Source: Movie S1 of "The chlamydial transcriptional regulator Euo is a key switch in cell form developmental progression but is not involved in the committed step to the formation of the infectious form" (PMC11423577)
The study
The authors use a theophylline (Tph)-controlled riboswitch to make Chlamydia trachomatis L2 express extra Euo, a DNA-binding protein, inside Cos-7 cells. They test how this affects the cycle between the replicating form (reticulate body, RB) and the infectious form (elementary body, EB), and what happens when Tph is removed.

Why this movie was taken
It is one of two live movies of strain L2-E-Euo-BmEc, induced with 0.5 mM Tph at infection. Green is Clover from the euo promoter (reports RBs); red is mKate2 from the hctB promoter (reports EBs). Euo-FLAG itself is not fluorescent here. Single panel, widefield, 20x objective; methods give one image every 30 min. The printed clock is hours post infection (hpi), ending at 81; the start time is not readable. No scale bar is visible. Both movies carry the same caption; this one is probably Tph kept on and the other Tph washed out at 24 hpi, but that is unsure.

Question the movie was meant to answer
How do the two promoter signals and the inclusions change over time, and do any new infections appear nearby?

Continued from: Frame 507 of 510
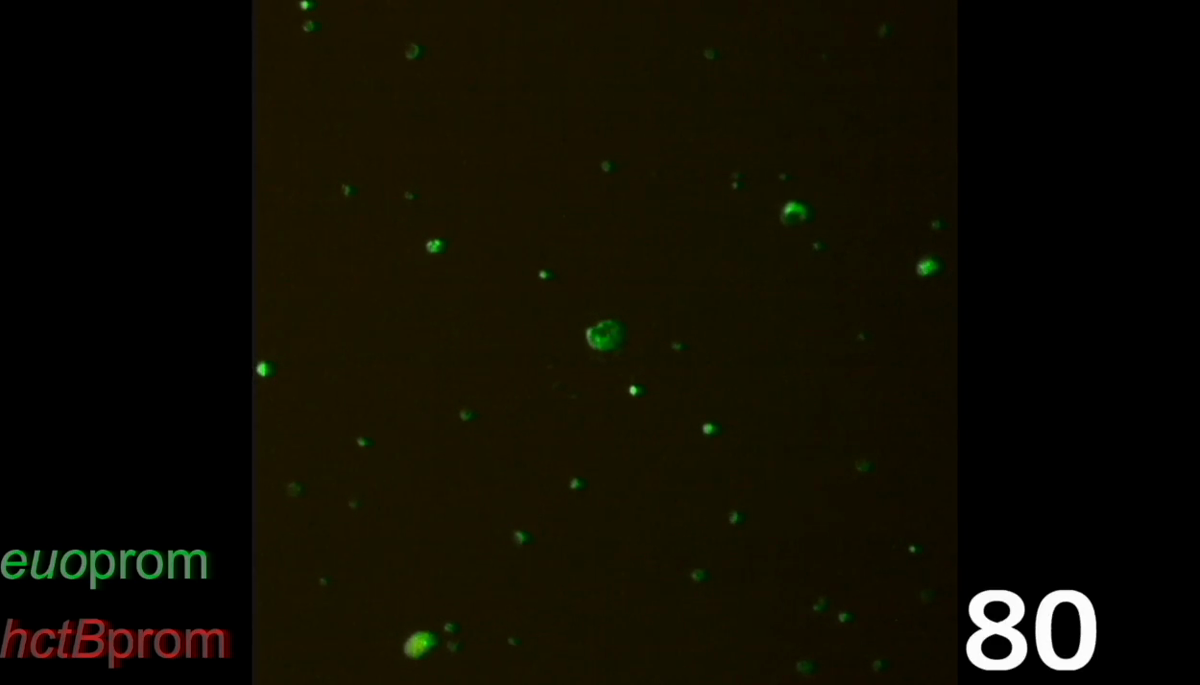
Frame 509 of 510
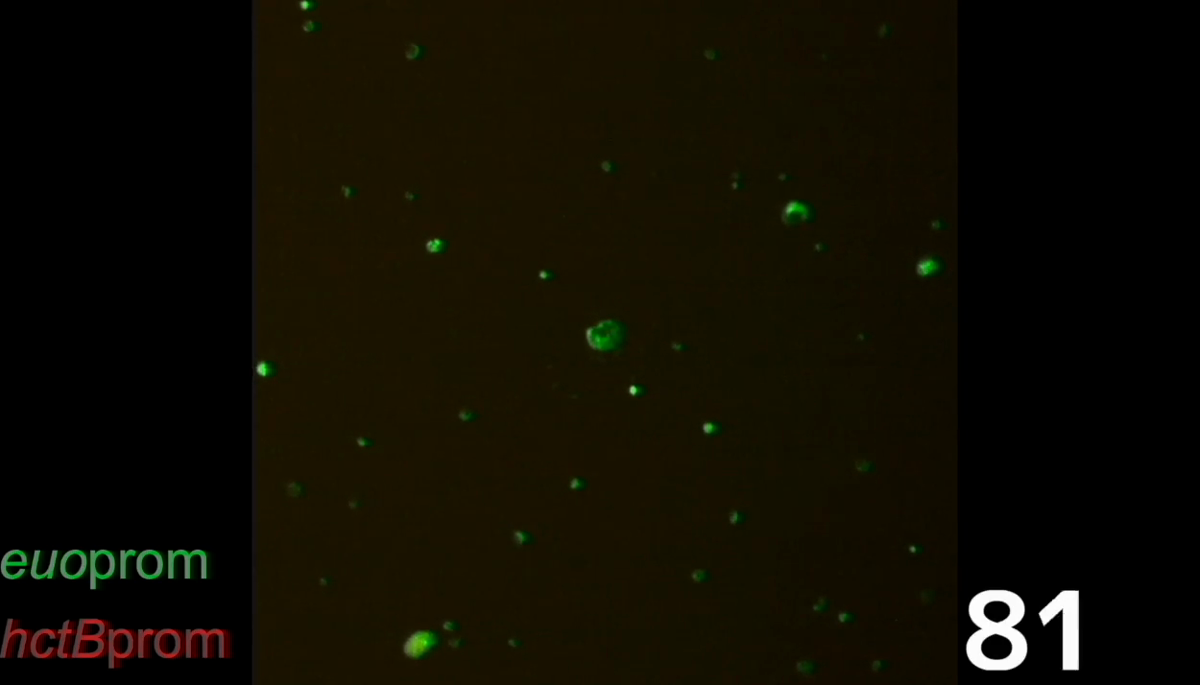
The infections end the movie much as they were: between 80 and 81 hpi no established inclusion grows or ruptures. The compact lower-left inclusion holds its Clover-bright bacteria with weak hctB-driven mKate2, the crescent and grainy remnants keep theirs, and the new focus above the crescent persists. This interval is probably only about fifteen minutes, so it adds no real test of growth.

Over the whole movie, several infections grew by 34 hpi or later and several lost Clover abruptly, yet only one inclusion gained even weak mKate2, and only one probable new infection appeared, after about 75 hpi. In the companion movie of the same strain, several inclusions turn strongly mKate2-positive from about 29 hpi and clusters of new infections spread beside some of them from about 48 hpi, so the reporter and reinfection are both detectable in this system. The contrast fits theophylline kept on here, with extra Euo holding hctB off in most bacteria and few infectious EBs made. It does not prove it: which movie had theophylline washed out is not labelled, and stable Clover cannot tell living, stalled RBs from dead ones.

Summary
Chlamydia trachomatis normally replicates as RBs inside an inclusion, then some RBs switch on late genes such as hctB, become EBs and infect other cells. Here euo-promoter Clover dominates from about 25 to 81 hpi. RBs still multiply at first: between 25 and 34 hpi the central inclusion's outline grows about 1.8-fold and the lower-left one's more than doubles, and the right-margin infection grows nearly fivefold by 67 hpi. Growth then slows or stops.

Several inclusions lose Clover abruptly: small ones by 25-29 hpi, the first circled one from 28 hpi, the central one at 35-37 hpi, the left-margin one at 43-45 hpi, and a smaller neighbour of the central one at 72 hpi. Each leaves a dim crescent, ring or clump, probably after the inclusion or host cell ruptured. Two late events break the pattern: the lower-left inclusion gains weak hctB-driven mKate2 from about 60 hpi, and a faint new Clover focus appears above the first crescent at 75-76 hpi and grows.

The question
The movie answers largely. Clover persists in intact inclusions and remnants, while mKate2 is absent except for the weak late signal in one inclusion (frames 1, 233, 361, 509). Near the ruptures no growing infection appears for about 47 hours, and only one probable new infection is seen by 81 hpi (frames 475, 507). In the companion movie of the same strain, several inclusions become strongly mKate2-positive from about 29 hpi, and new infections cluster beside some of them from about 48 hpi. The contrast fits theophylline kept on here and removed there, with Euo limiting EB production. In other work, Euo overexpression cut infectious progeny more than tenfold and inclusion size by about 40% (PMC10653925). The movies' conditions are unconfirmed, host cells are unseen, and stable Clover cannot distinguish living RBs from dead ones.

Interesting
1. Ruptured inclusions keep bacteria for a day or more (frames 57-509). RBs may stay docked to inclusion membrane, or be trapped in debris. Retention is fairly certain, its cause is not. Test with an inclusion-membrane marker, a host-permeability dye and a bacterial viability stain.

2. The lower-left inclusion gains mKate2 about 35 hours later than normal hctB activity would begin (frames 361-509). A few bacteria may escape repression, for example by losing the Euo construct. Confidence is moderate that the signal is real, because it appears at unchanged size and Clover and not in the other large infections, but low about its cause. Test with HctB immunostaining, Euo-FLAG staining and infectious-progeny counts.

3. The focus above the first crescent brightens about as young infections do in the companion movie, so it is probably a late reinfection; confidence is moderate. The faint specks near the central remnant from about 49 hpi behave differently: they never grow and partly fade, so stranded bacteria or debris is more likely. Test with longer imaging, host-membrane labelling and transfer of medium to fresh cells.

